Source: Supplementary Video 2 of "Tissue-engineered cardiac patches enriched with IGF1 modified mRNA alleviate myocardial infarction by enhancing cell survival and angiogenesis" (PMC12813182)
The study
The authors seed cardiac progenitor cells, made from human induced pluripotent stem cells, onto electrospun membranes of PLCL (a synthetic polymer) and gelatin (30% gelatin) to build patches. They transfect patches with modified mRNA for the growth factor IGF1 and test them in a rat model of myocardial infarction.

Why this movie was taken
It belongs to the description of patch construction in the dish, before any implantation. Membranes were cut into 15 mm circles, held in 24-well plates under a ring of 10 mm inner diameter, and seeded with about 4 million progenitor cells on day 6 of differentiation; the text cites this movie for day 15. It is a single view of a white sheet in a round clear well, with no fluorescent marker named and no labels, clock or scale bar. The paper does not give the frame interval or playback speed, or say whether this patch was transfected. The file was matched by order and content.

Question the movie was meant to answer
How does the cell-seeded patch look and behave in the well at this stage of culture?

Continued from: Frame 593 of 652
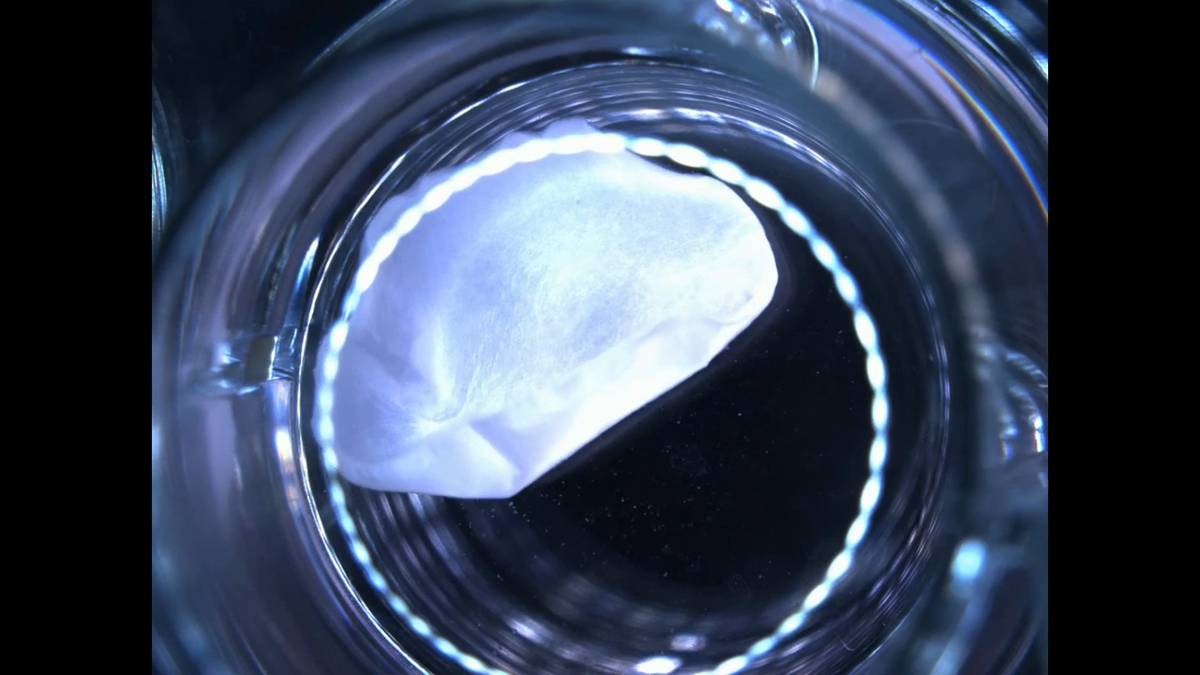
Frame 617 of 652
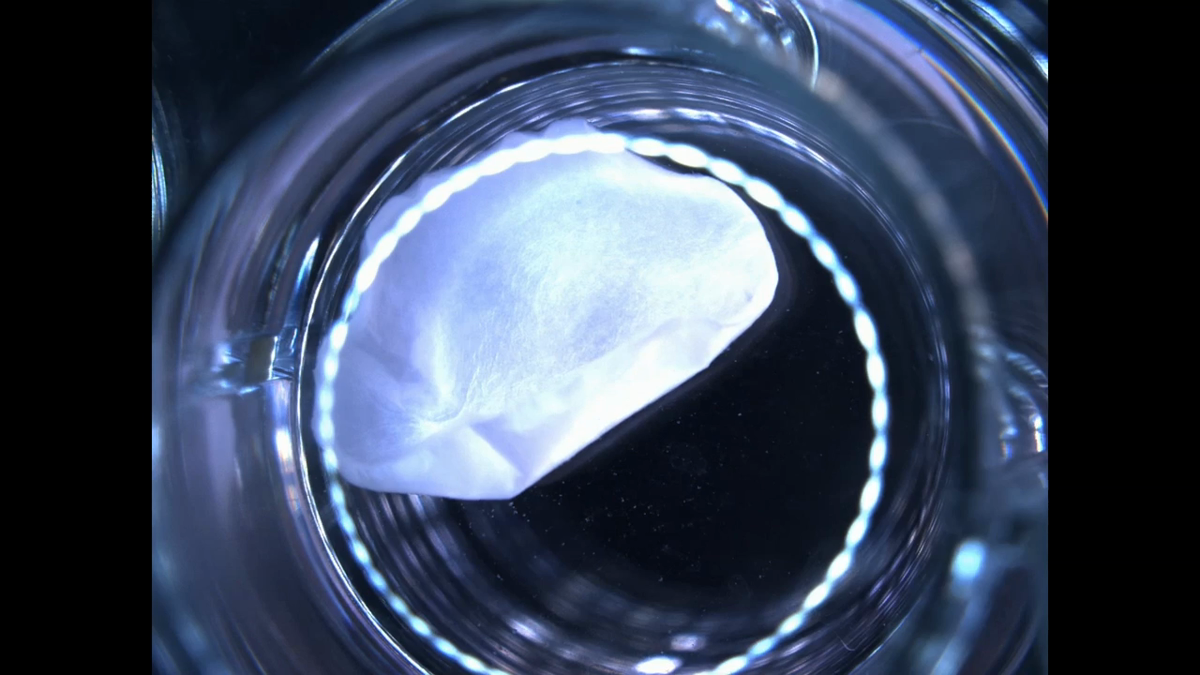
The cells are probably still in diastole, with no new twitch. The flap and creased corner ease outward by a barely visible amount, mostly early on, and the patch then holds still with the pit and its curved ridge exposed. The sheet is back in its usual partly folded resting shape, with the fold as far from the textured zone as in earlier rests, so cell tension and the bent fibres are probably close to balance and nothing suggests contracture building up over the beats.

About 55 frames have passed since the peak near frame 562. Pacemaking cells may be drifting toward threshold during this quiet, but that electrical change moves nothing and cannot be seen here. Closures have taken roughly 10 to 16 frames to reach full depth, so a peak at the early end of the predicted 627-637 window now needs a prompt, quick start. A pause like the earlier 85-90 frame gap remains possible.

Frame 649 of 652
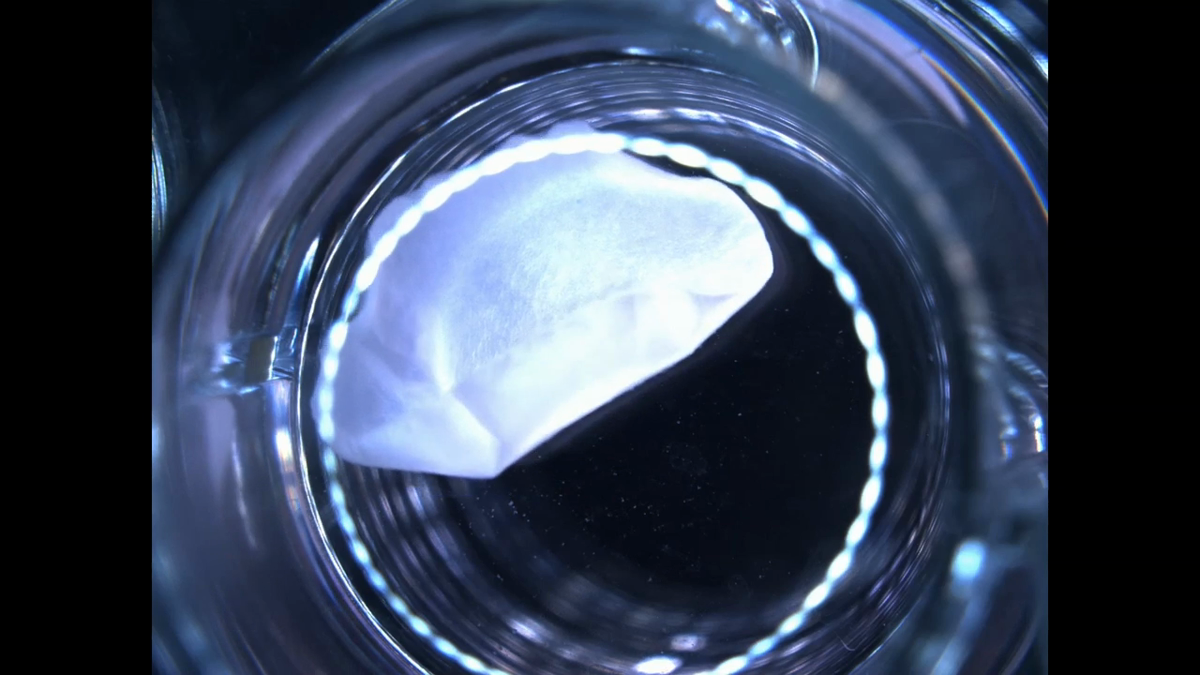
The cells probably fire one more twitch after a long rest and have only just begun to let go. The patch stays still until about frame 628. The flap then starts inward, hides the pit within about ten frames and lifts the creased corner. The fold is deepest near frame 644 and has barely reopened, so the movie ends before this relaxation can be followed.

The peak comes about 80 frames after the last, so the 65-75 frame rhythm I predicted was too narrow. As with the earlier late beat, the delay lies in the rest and the closure itself is quick, which points to slower drift of pacemaking cells toward threshold rather than weaker contraction or coupling. Gaps in the second half average somewhat longer than in the first, so mild slowing is possible, but one near-normal gap in between argues for variability. Overall, the patch supports spontaneous, coordinated but irregularly spaced beating that repeatedly bends its scaffold.

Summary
The patch is a contractile layer of human iPSC-derived cardiac cells on an elastic PLCL-gelatin sheet. When pacemaking cells reach threshold, excitation probably spreads through gap junctions, calcium rises, and the cells shorten together. The probably cell-seeded inner zone then bends the sheet, and the unseeded rim buckles. As calcium is cleared, the fibres recoil against drag. This machinery is inferred, since the movie shows only sheet motion.

The movie opens during a closure that relaxes by about frame 17. Nine more closures follow, deepest near frames 71, 135, 203, 274, 342, 429, 494, 561 and 645. Gaps are about 64-71 frames at first, then vary from about 65 to 87; the picture refreshes only about every five frames, so each is uncertain by that much. The delays lie in the rests. Every closure shortens the distance from textured zone to fold by a similar 12-14%, and each reopening that can be followed restores it to within about 1%, so neither fatigue nor contracture is evident.

The resting shape is the same each time, but not the resting place: the whole patch turns about 1.7 degrees per beat, roughly 13 degrees between the first and last rests. Flap and creased corner recover together once this turning is allowed for.

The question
The movie answers partly. It shows clearly that the patch is a thin, folded, flexible sheet lying free in the well, and that its whole visible structure bends repeatedly. Frames 1, 273, 428 and 644 show closed states; 49, 261, 403 and 617 show open rests. Ten closures, counting the first, with long rests between them, make spontaneous, coordinated cardiomyocyte contraction the best explanation. No pacing electrode is visible, but external stimulation is not formally excluded.

It cannot give beats per minute, force, cell identity, calcium timing or conduction, because there is no marker or time calibration. With one patch and no cell-free control, it also says nothing about reproducibility or IGF1.

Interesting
1. The patch turns and shifts across the well in steps. The textured zone moves mainly as the fold begins to reopen and stays put during rests; the step is the same after short and long gaps, and debris beside the patch does not move with it, so steady flow is unlikely. The reopening flap probably pushes against the floor or medium. The displacement is near certain, the mechanism moderately so. Test: track landmarks before and after blebbistatin, and in fluids of different viscosity.

2. The rim is most drawn in slightly before the fold is deepest, and spreads while the flap is still folded (frames 329-357, 487-502). The lead is only one or two picture refreshes, but it recurs and survives correction for the turning. The crease may outlast cell tension, or cells near the rim may relax first. I am moderately confident of the order, less of the cause. Test: image calcium alongside motion on flat and folded patches.

3. Gaps become more variable after about frame 340, including two of roughly 85 frames. The paper's movie of beating iPSC-derived cardiomyocytes without a patch repeats more evenly, about every 23 of its own frames, though the two playback rates cannot be compared. Pacemaker variability, cooling (which slows such cells, PMC10098744) or competing pacemaking sites could explain the patch's irregularity; with so few beats, confidence in a trend is low. Test: record longer at controlled temperature with voltage mapping.

